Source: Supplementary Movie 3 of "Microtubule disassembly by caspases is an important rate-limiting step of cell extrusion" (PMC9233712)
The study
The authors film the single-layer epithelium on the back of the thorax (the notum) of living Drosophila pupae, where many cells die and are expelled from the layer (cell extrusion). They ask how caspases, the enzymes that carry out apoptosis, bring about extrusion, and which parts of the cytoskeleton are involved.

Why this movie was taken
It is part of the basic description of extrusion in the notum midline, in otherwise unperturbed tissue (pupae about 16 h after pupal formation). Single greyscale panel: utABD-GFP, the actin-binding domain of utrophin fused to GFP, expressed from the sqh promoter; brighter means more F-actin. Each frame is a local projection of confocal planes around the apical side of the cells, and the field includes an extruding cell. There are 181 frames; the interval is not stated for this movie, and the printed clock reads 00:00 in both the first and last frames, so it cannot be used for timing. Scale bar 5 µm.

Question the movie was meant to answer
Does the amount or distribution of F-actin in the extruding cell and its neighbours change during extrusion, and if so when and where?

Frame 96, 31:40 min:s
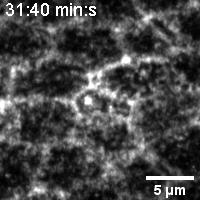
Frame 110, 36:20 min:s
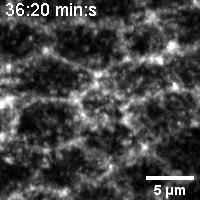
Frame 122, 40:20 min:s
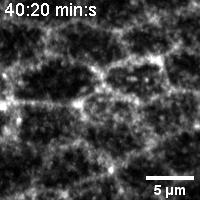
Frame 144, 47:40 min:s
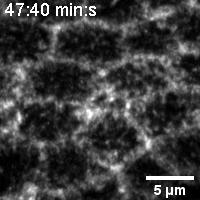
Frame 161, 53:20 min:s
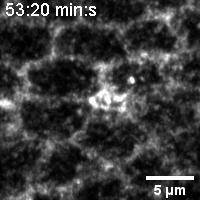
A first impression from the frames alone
The apex loses much of its area before any closed F-actin ring exists. Seen: the apex shrinks from about 14 to 8-9 µm² between 40:00 and 44:00 and then pauses near 8 µm² until about 47:40. During this time its outline is patchy and its lower border thin or blurred; an outline encircling a clear space appears only at 50:40-51:20. Known: purse-string models expect ring contraction to drive constriction. Inference: the first phase has another cause, such as loss of internal support (for example microtubules), medial contraction, or neighbour pressure. The pause suggests two mechanically different phases. This bears directly on the question behind the movie, so it is important but probably anticipated by the study.

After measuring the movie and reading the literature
Dying cell's top shrinks before actin ring forms
In the one fly-thorax cell filmed here, the outer face of the dying cell loses roughly 38% of its area after constriction starts and before a bright actin ring forms, as the source paper already reports for 37 cells; the pause proposed between the two stages was not found at the stated time.

What this movie cannot test comes first: it has only an actin channel, so the cause of early constriction is untested here, and it shows one extruding cell.

In that cell (1 of 1) the apex falls from about 14 µm² at frame 121 to 11 at frame 133 and 8.7 at frame 149, then collapses. Edge F-actin stays between 1.2 and 1.45 times neighbouring junctions, drifting up modestly, then reaches 2.2 by frame 161; every sector is clearly enriched only from frames 151-154. So about 38% of the area at onset is gone before an enriched ring exists. The paper reports the same for 37 cells (Fig. 1h).

Two of the reader's statements came out against. The outline is not open: after averaging, baseline actin covers 92-100% of it, at least as completely as around four control cells, although the contour method favours bright ridges. A closed outline is visible by eye as early as frames 63-73. What is absent is enrichment. And area keeps falling between 44:00 and 47:40. A stall lies earlier, at frames 125-133 and 11 µm²; another at frames 143-149 is possible. The E-cadherin movie has one stall at 12-13 µm². Fluctuating constriction is plotted in Fig. 1i-j and S1c, so a mechanical boundary is not needed, though one smooth average cannot exclude it.

The printed clock misleads. Fig. 1g shows this cell; its panels at -40, -20, -10 and 0 min match frames 120, 150, 165 and 180 by eye, giving 40 s per frame, twice the printed rate. Fig. S1i may plot this cell: duration, onset and relative perimeter agree, but its absolute perimeter is double mine, so this stays an inference. It contains two small shoulders near my stalls.

The reader's inference that something other than a ring starts constriction agrees with the paper, whose vertex model, ROCK depletion and microtubule experiments point to microtubule loss. I rely on the text for those; Figs 3-6 were not viewed. One measurement sits awkwardly: medial F-actin in this cell rises from 0.49 to 0.77 of reference before frame 121 while controls do not. Blur from approaching edges could do this, and the 37-cell average is flat until about -15 min, but a medial contribution in this cell is not excluded.

Overall: the main observation is real and is already stated and plotted in the source paper; the pause is not a new result.

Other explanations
1. Medial F-actin contraction drives the first phase. For: medial/reference F-actin rises 0.49 (f61) to 0.77 (f121) to 1.00 (f149) while controls fall 0.41 to 0.33. Against: blur from the edges raises the interior as area shrinks; the paper's n=37 medial mean is flat until about -15 min. About 15%, not excluded for this cell.
2. A closed baseline cortical belt contracts with little extra F-actin. For: coverage at least 0.92, edge drift 1.18 to 1.45, contraction yield rising at onset (Fig. 1k). Against: no early rounding (Fig. 2j); ROCK RNAi leaves extrusion speed unchanged. About 15%. It can act together with microtubule loss.
3. Neighbour pressure. Not tested; about 5%.
4. Two mechanical phases separated by a true pause. For: stall at f125-133, perhaps f143-149; a smooth n=37 mean (Fig. 1h) does not exclude it, since averaging would hide unsynchronised stalls. Against: area falls through the stated interval; stalls occur at several areas. About 10%. An early/late distinction without a pause is the paper's own.
5. Projection or segmentation artefact. Can produce the stalls (a 2.5 µm² tracking jump exists at f104-105, outside the reported window) but not the whole fall to closure, which is visible by eye. Under 5% for the shrinkage.

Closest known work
PMC9233712 (source, opened) is nearest: same movie, same conclusion on 37 cells. Left as new: only the remark that one trace has short stalls, which its own Fig. 1i and S1i already display. PMC7132776 (opened passages): fly larval abdominal cells constrict apically before apoptosis with pulsed apicomedial actomyosin, and boundary cells constrict without pulsing; same stepwise area loss, different tissue, actomyosin-based. PMC7810754 (abstract only): heterogeneous, discontinuous actomyosin cables and lamellipodia in apoptotic extrusion; same caution about a uniform purse string, different system. PMC10171865 (abstract only): ratchet-like constriction of ingressing mouse epiblast cells; stepwise, not apoptotic.

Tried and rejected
Forward contour tracking lost the right third of the apex at f101-151, following a medial actin bar, and gave 8-9 µm² near f121; rejected and replaced by backward tracking plus wide-band refitting. A residual jump at f104-105 (about 13 to 15.5 µm²) is the same error, so areas at f97-104 are unreliable. First control-cell script failed and was rerun. Movie 2 area trace followed the outer myosin rim and was not used for timing. Movie 1's time scale could not be fixed from Fig. 1c, so its stall is given in frames. 'More than half lost before the ring', measured from the f61 peak, was dropped because that peak is a fluctuation.

